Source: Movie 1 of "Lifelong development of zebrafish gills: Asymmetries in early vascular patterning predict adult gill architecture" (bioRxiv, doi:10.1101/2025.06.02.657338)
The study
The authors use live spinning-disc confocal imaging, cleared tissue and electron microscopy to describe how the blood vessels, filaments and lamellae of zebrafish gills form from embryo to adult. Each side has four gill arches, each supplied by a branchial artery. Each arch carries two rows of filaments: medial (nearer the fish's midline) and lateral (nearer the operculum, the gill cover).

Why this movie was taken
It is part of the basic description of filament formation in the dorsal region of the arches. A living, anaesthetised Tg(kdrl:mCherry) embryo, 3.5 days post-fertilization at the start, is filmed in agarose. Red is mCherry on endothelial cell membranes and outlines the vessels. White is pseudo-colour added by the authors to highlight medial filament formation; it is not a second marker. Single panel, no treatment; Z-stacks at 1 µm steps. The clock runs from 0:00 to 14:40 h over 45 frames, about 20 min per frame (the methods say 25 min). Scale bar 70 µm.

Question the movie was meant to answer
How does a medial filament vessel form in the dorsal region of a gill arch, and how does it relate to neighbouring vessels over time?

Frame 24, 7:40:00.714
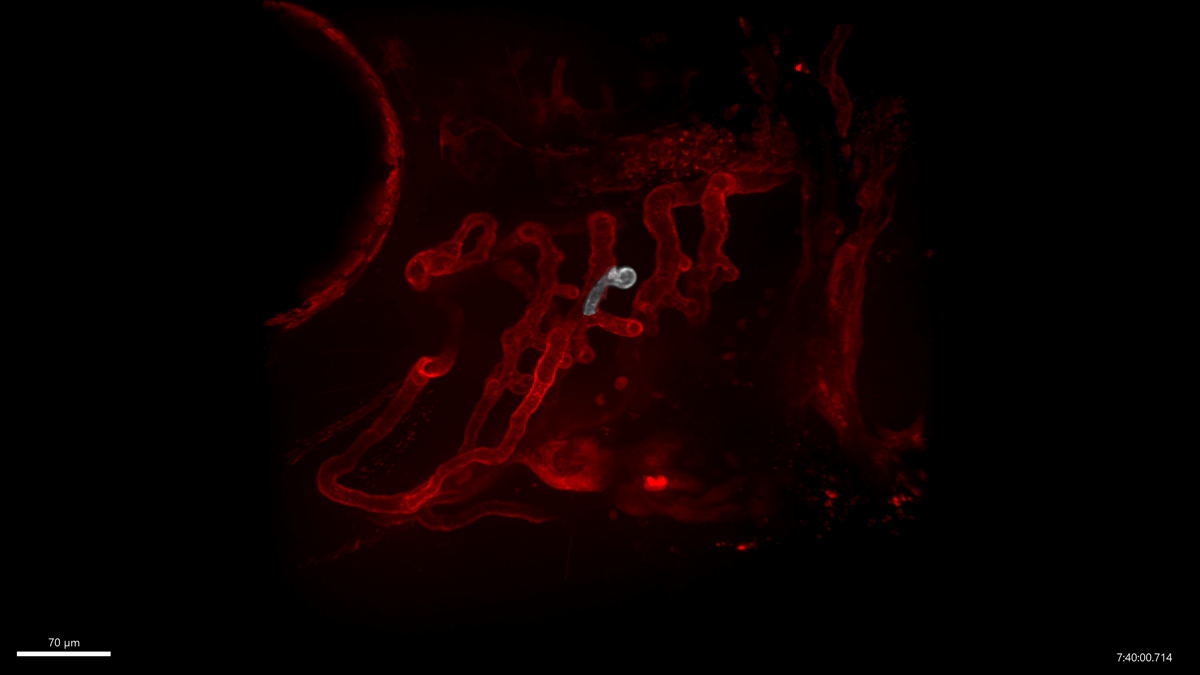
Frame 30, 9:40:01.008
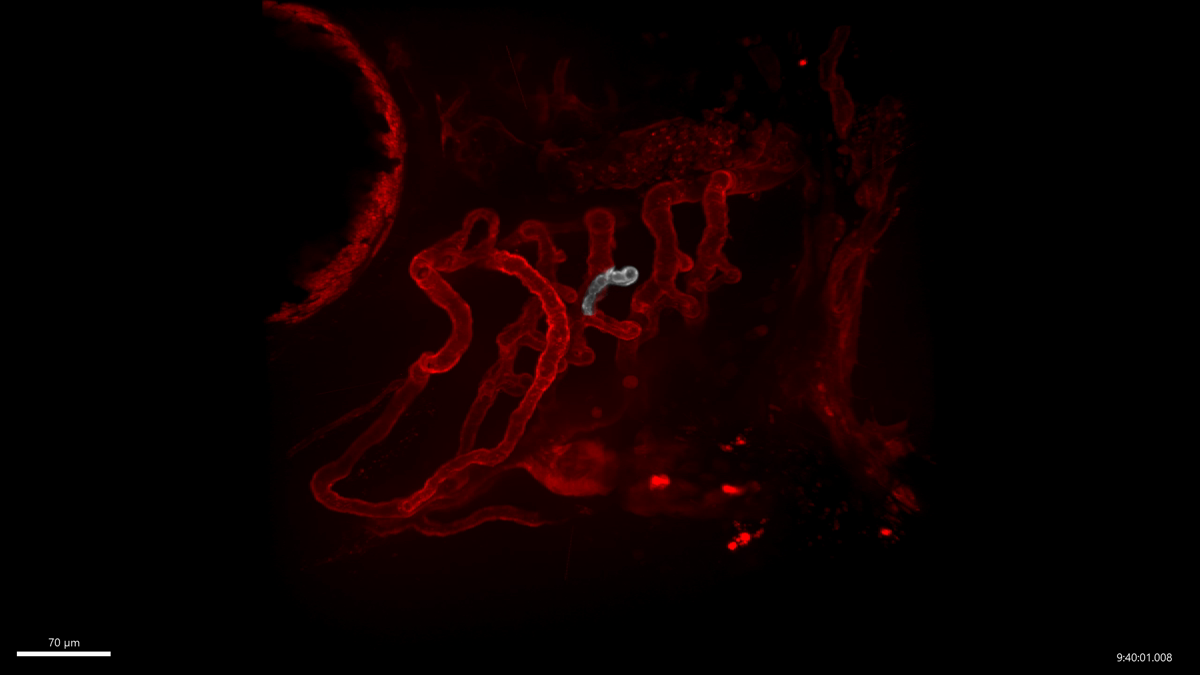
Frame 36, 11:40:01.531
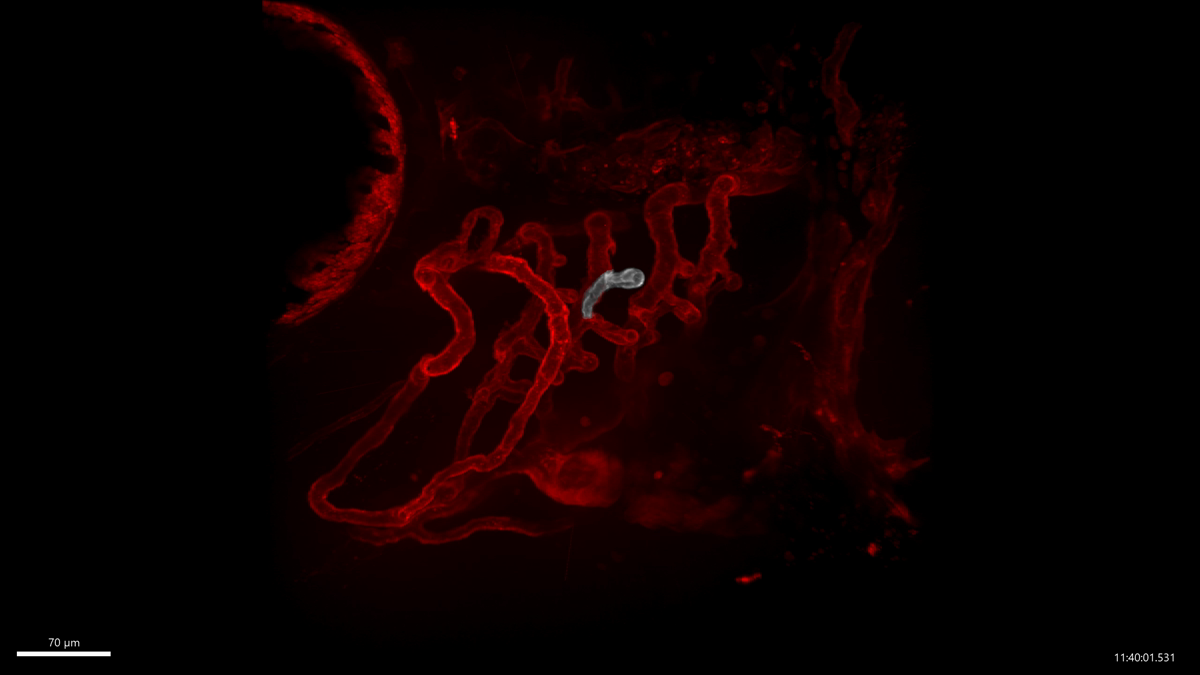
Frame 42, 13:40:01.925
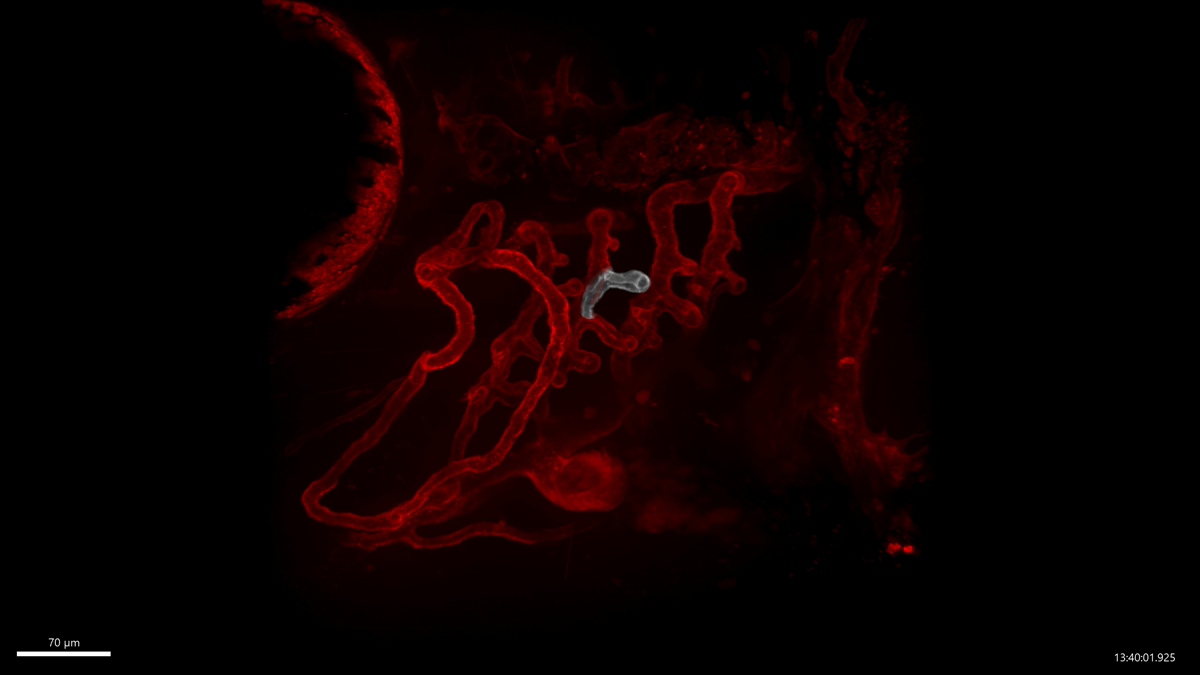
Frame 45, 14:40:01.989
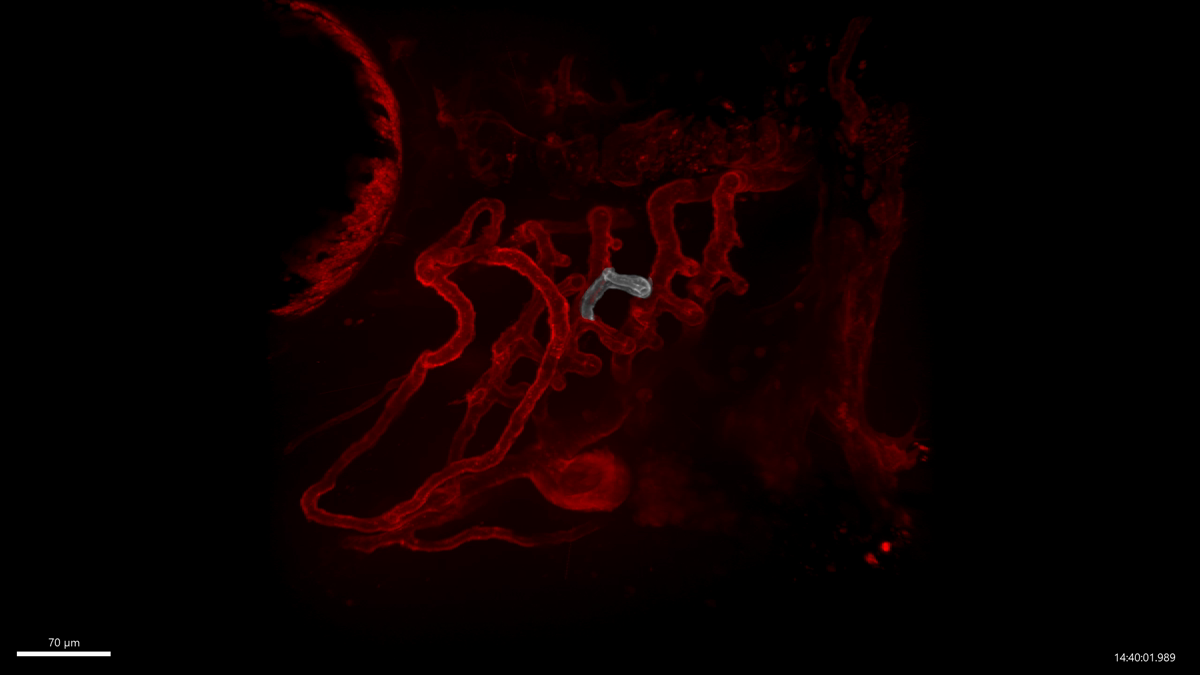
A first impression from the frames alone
The bend may be a second connection to the artery, putting the filament in series with the arch. Seen: from about 8:20 a bright spot marks the top of the bend. By 14:40 it is an angular corner, with the dorsal artery shaft ending directly above it and the stalk leading ventrally. Together they look like a three-way junction. Known: a filament loop needs an inlet and an outlet. Inference: one channel of the outer limb could open ventrally through the stalk and the other dorsally at the corner, so the early single arch artery would be divided into supply and drainage segments. The notes looked for attachment mainly at the foot. A fold or overlap at different depths would also give a bright corner.

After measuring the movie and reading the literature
The bend is probably the filament's original artery root
In one young zebrafish gill filament, the bright corner is most likely where the vessel first budded from the arch artery, while its other end runs down to a second artery, a two-ended layout the authors already draw.

What cannot be tested comes first: the movie is a flat projection with no flow signal, so whether the corner truly opens into the artery, and which way blood runs, is inferred. Everything below concerns one coloured filament in one embryo.

A gill filament needs one vessel in and one out. The first reader saw a bright corner on the new medial filament and proposed a second opening into the arch artery that divides it into supply and drainage.

The bright corner is real. It reaches 2.6-2.7 times the vessel's median brightness at frames 25-26, then fluctuates, and is mostly unsaturated. In frames 43-45 a small ring or stub appears at the artery edge; one channel of the outer limb ends there and the other turns down the stalk. So the idea of two limbs with two destinations fits.

Two parts need correcting. First, this is probably the first connection, not the second. The white vessel touches the artery in 45 of 45 frames, and its corner stays within 5 pixels of the artery's edge throughout. The corner does move, about 26 pixels after drift correction, so identity rests on continuity rather than on a tracked cell. The later connection is the stalk. Second, the artery does not visibly end. With the grey recolouring excluded, red signal runs past the corner in 45 of 45 frames at three thresholds, and an artificial gap was caught in 20 of 20 frames. Against this, the strictest threshold keeps the link in only 33 of 45 frames, so the exposed wall is dim. The authors' other rendering of arch 2 shows a continuous artery at 14:40. In the same movie, arches 3 and 4 carry filament roots on unbroken arteries, with a clear separate return vessel in one.

The source paper already gives this anatomy. The filament sprouts from the medial branchial artery, loops, and joins the lateral one at about 8 h; Fig. 4C draws both ends, and rotated surfaces in Fig. 6 show a limb on each artery in arch 1 later. The series circuit is there too, by another event: a ventral pinch-off at 4.5-5 dpf, after which blood is said to reach the medial artery only through filaments. The published version repeats this. At the stage filmed, the filament is best read as a parallel branch beside an open artery.

What remains is a small, unexplained brightening in one filament. The finding helps in reading the movie but is ordinary and already in the paper.

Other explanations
1. Fold/overlap brightness, with the true root hidden behind the stalk: about 13%. For: a projected bend over a wall brightens; the spot fluctuates; no depth data. Against: stub/ring at the artery edge in frames 43-45; contact there from the start.
2. A genuinely new second opening made about 8:20: about 3%. For: brightness step at frames 25-26. Against: contact precedes it in 25 of 25 frames.
3. Artery interrupted at the corner, all arch blood detouring through this filament: about 3%. For: the shaft seems to stop where grey begins, and strict-threshold continuity fails in 9 of 20 late frames. Against: 20 of 20 late frames connected at three lower thresholds with a working gap control; continuous MBA in Fig. 4B. Projection of a neighbouring vessel could mimic continuity.
4. Mask/display artefact alone: about 1% for the spot (unsaturated structure inside the mask), but it does explain the apparent end of the artery.

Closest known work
Nearest: PMC12517346 (opened), the published version of this study. Same: filament sprouts from MBA and fuses with LBA; later pinch-off places filaments between LBA and MBA. Differs: arch division is at a ventral pinch-off, not at this bend. Left as new: only the unremarked bright spot, in one filament. It cites Morgan and Tovell 1973, Olson 2002 and Coughlan and Gloss 1984 (not opened). PMC12927525 (opened): afferent and efferent branchial and filamental arteries with flow direction in zebrafish gill; no early morphogenesis of this bend in the passages read. PMC9239679 and PMC11803975 appeared in searches, not opened.

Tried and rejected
Lumen, depth and red-cell tests: cannot be run on the projection. Artery interruption: not supported at three thresholds (45 of 45 connected, gap control 20 of 20), weaker at the strictest (33 of 45). Width of the artery below the corner: vessels merged, not measurable. Saturation/colour-merge cause of the spot: not supported. Opercular-artery pixel count as a positive control for the frame-24 dropout: it fell smoothly and did not isolate the dropout, so not used. First peak search cropped the top and was redone. Movie 2: unusable.

